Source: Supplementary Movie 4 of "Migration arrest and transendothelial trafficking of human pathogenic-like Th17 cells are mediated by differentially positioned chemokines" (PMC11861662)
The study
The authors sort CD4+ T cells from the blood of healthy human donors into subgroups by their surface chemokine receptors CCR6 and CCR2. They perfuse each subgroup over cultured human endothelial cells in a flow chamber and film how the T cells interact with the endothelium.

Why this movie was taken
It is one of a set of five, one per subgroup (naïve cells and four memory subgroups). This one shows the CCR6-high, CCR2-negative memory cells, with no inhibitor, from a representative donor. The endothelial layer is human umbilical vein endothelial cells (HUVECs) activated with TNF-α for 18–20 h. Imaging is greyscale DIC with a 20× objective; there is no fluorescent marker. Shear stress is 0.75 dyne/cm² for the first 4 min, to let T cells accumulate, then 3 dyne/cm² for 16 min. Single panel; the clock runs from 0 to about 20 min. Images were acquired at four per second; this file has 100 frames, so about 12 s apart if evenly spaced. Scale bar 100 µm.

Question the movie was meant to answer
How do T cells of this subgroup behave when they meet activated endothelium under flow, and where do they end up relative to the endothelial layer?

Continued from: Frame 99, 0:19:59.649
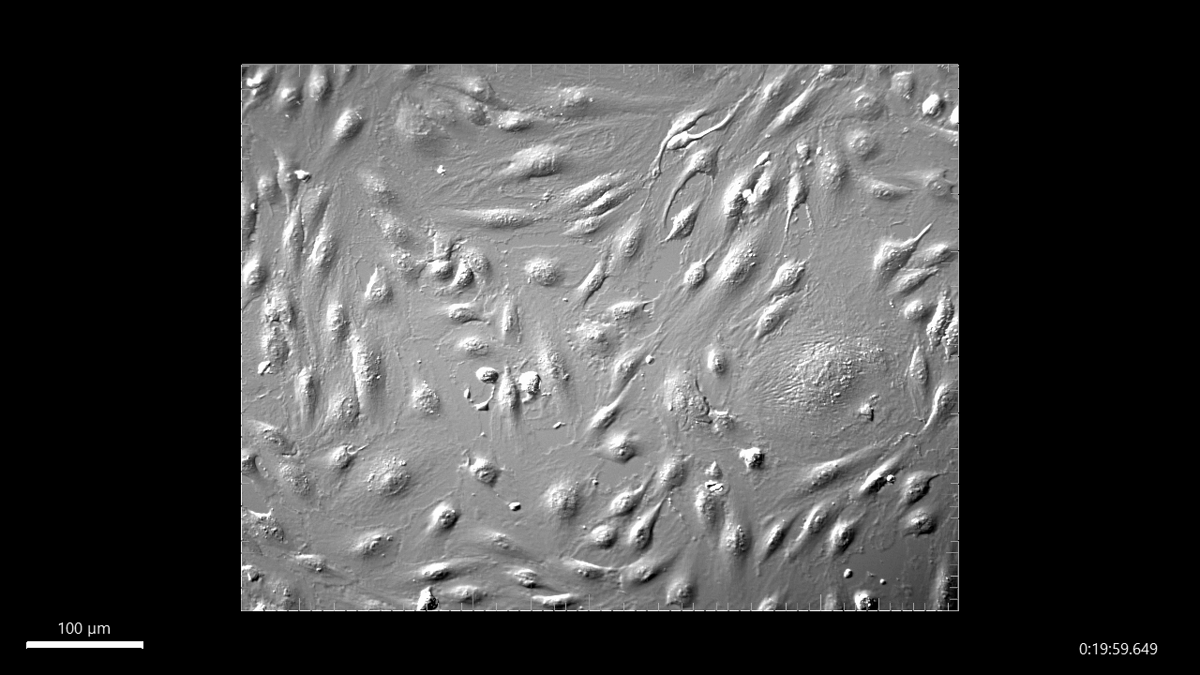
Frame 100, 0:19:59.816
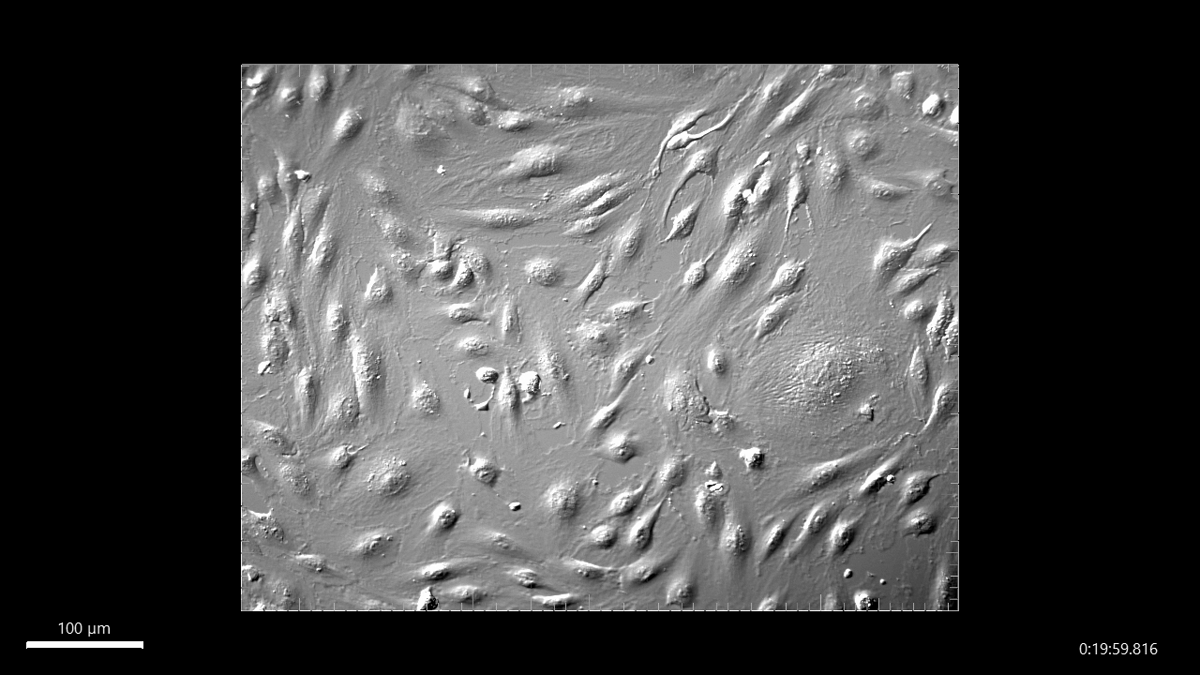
The T cells and endothelium do not visibly change, as expected over only 0.17 s. A T cell crawling at the few micrometres per minute estimated earlier would advance roughly 0.01–0.02 µm, and even one rolling at 2 µm/s only about 0.3 µm. The stillness therefore cannot separate crawling from firm arrest or slow rolling; it excludes only faster movement, such as that of cells carried freely by the flow, and none is evident here.

The movie thus ends with about a dozen T cells still associated with the activated endothelium at 3 dyne/cm². Some are bright and above the HUVECs, including the upstream crawler and the pair left in the core's gap. Others are flat and low-contrast, overlapping HUVEC bodies, and a few of these have probably crossed. Their persistence probably reflects integrin adhesion or shelter from the flow beneath the layer, while the earlier losses show that capture alone was not enough.

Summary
TNF-α-activated HUVECs catch CCR6-high, CCR2-negative memory T cells from the flow. Known selectin and VCAM-1 tethers, then chemokine-activated integrins, probably explain the sequence, though no molecule is visible here. T cells began accumulating at about 0:27, and roughly 25 were in contact by 2:02. Through 3:53 they divided into an arrested fraction, best seen around the granular HUVEC, and a fraction that rolled at about 1–8 µm/s or left, with losses roughly matching captures; one arrested cell had already polarised by about 2:52. When shear rose at about 4:00, roughly ten contacts had gone by 4:08 and many survivors crept downstream. Losses exceeded captures for minutes afterwards, and several cells that had stopped later slid or vanished, so arrest was often reversible. From about 7:05 a handful of firmly held cells flattened. Between about 9:30 and 13:05 at least two lost their brightness and came to overlap HUVEC bodies, probably by transmigrating, and others crawled across or against the flow. By 19:59 about a dozen remained, some bright and on top, others flat, on the same largely intact endothelium.

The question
The movie answers this largely. These cells tether, roll and sometimes arrest at low shear (0:27–3:53), and many detach or creep once shear rises (4:08–10:12). Most therefore end in the stream. Of those that stay, some remain bright above the HUVECs to the end. A minority probably cross: one between two elongated HUVECs (9:30–13:05) and one in the gap beside the granular HUVEC (from 10:50), with two less certain, on the tailed HUVEC and by the broad HUVEC's margin. The evidence is loss of refractility, flattening and overlap with HUVEC bodies while a held round T cell kept its brightness. In other work T cells beneath the layer lose the dark edges DIC gives those on top (PMC5810271), and DIC detection of crossing in a similar assay was checked by confocal imaging (PMC5869018). Transmigration thus looks possible but slow and inefficient. That fits work on MAIT cells, where CCR6 supported arrest and CCR2 the crossing step (PMC5869018), but this movie alone cannot show that lack of CCR2 is the cause here; that needs the companion subgroups, counted across donors.

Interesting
First, individual HUVECs seem to differ in supporting arrest. Successive T cells rolled over the broad HUVEC at about 2 µm/s (2:27, 3:28–3:41), while others held on the granular one. Patchy integrin ligand or chemokine could explain this, or captured cells helping to catch others. Confidence is moderate. Staining the filmed layer for E-selectin, VCAM-1, ICAM-1 and CCL20 would test it.

Second, one T cell crawled about 42 µm against the flow between 13:05 and 19:58 (roughly 6 µm/min), passing from one elongated HUVEC to the next, and the cell at the broad HUVEC's margin travelled about 25 µm, mostly across the flow. Confidence in active crawling is high for both. In other work upstream crawling on HUVECs depends on LFA-1 and ICAM-1 (PMC6527389); blocking LFA-1 after arrest would test that here.

Third, probable crossing came many minutes after arrest and involved cells that settled in gaps or along HUVEC margins, so finding a permissive junction may limit this subgroup. Confidence is low with so few cells. Labelled T cells and a junction marker, filmed in depth under flow, would show when and where each one crosses.

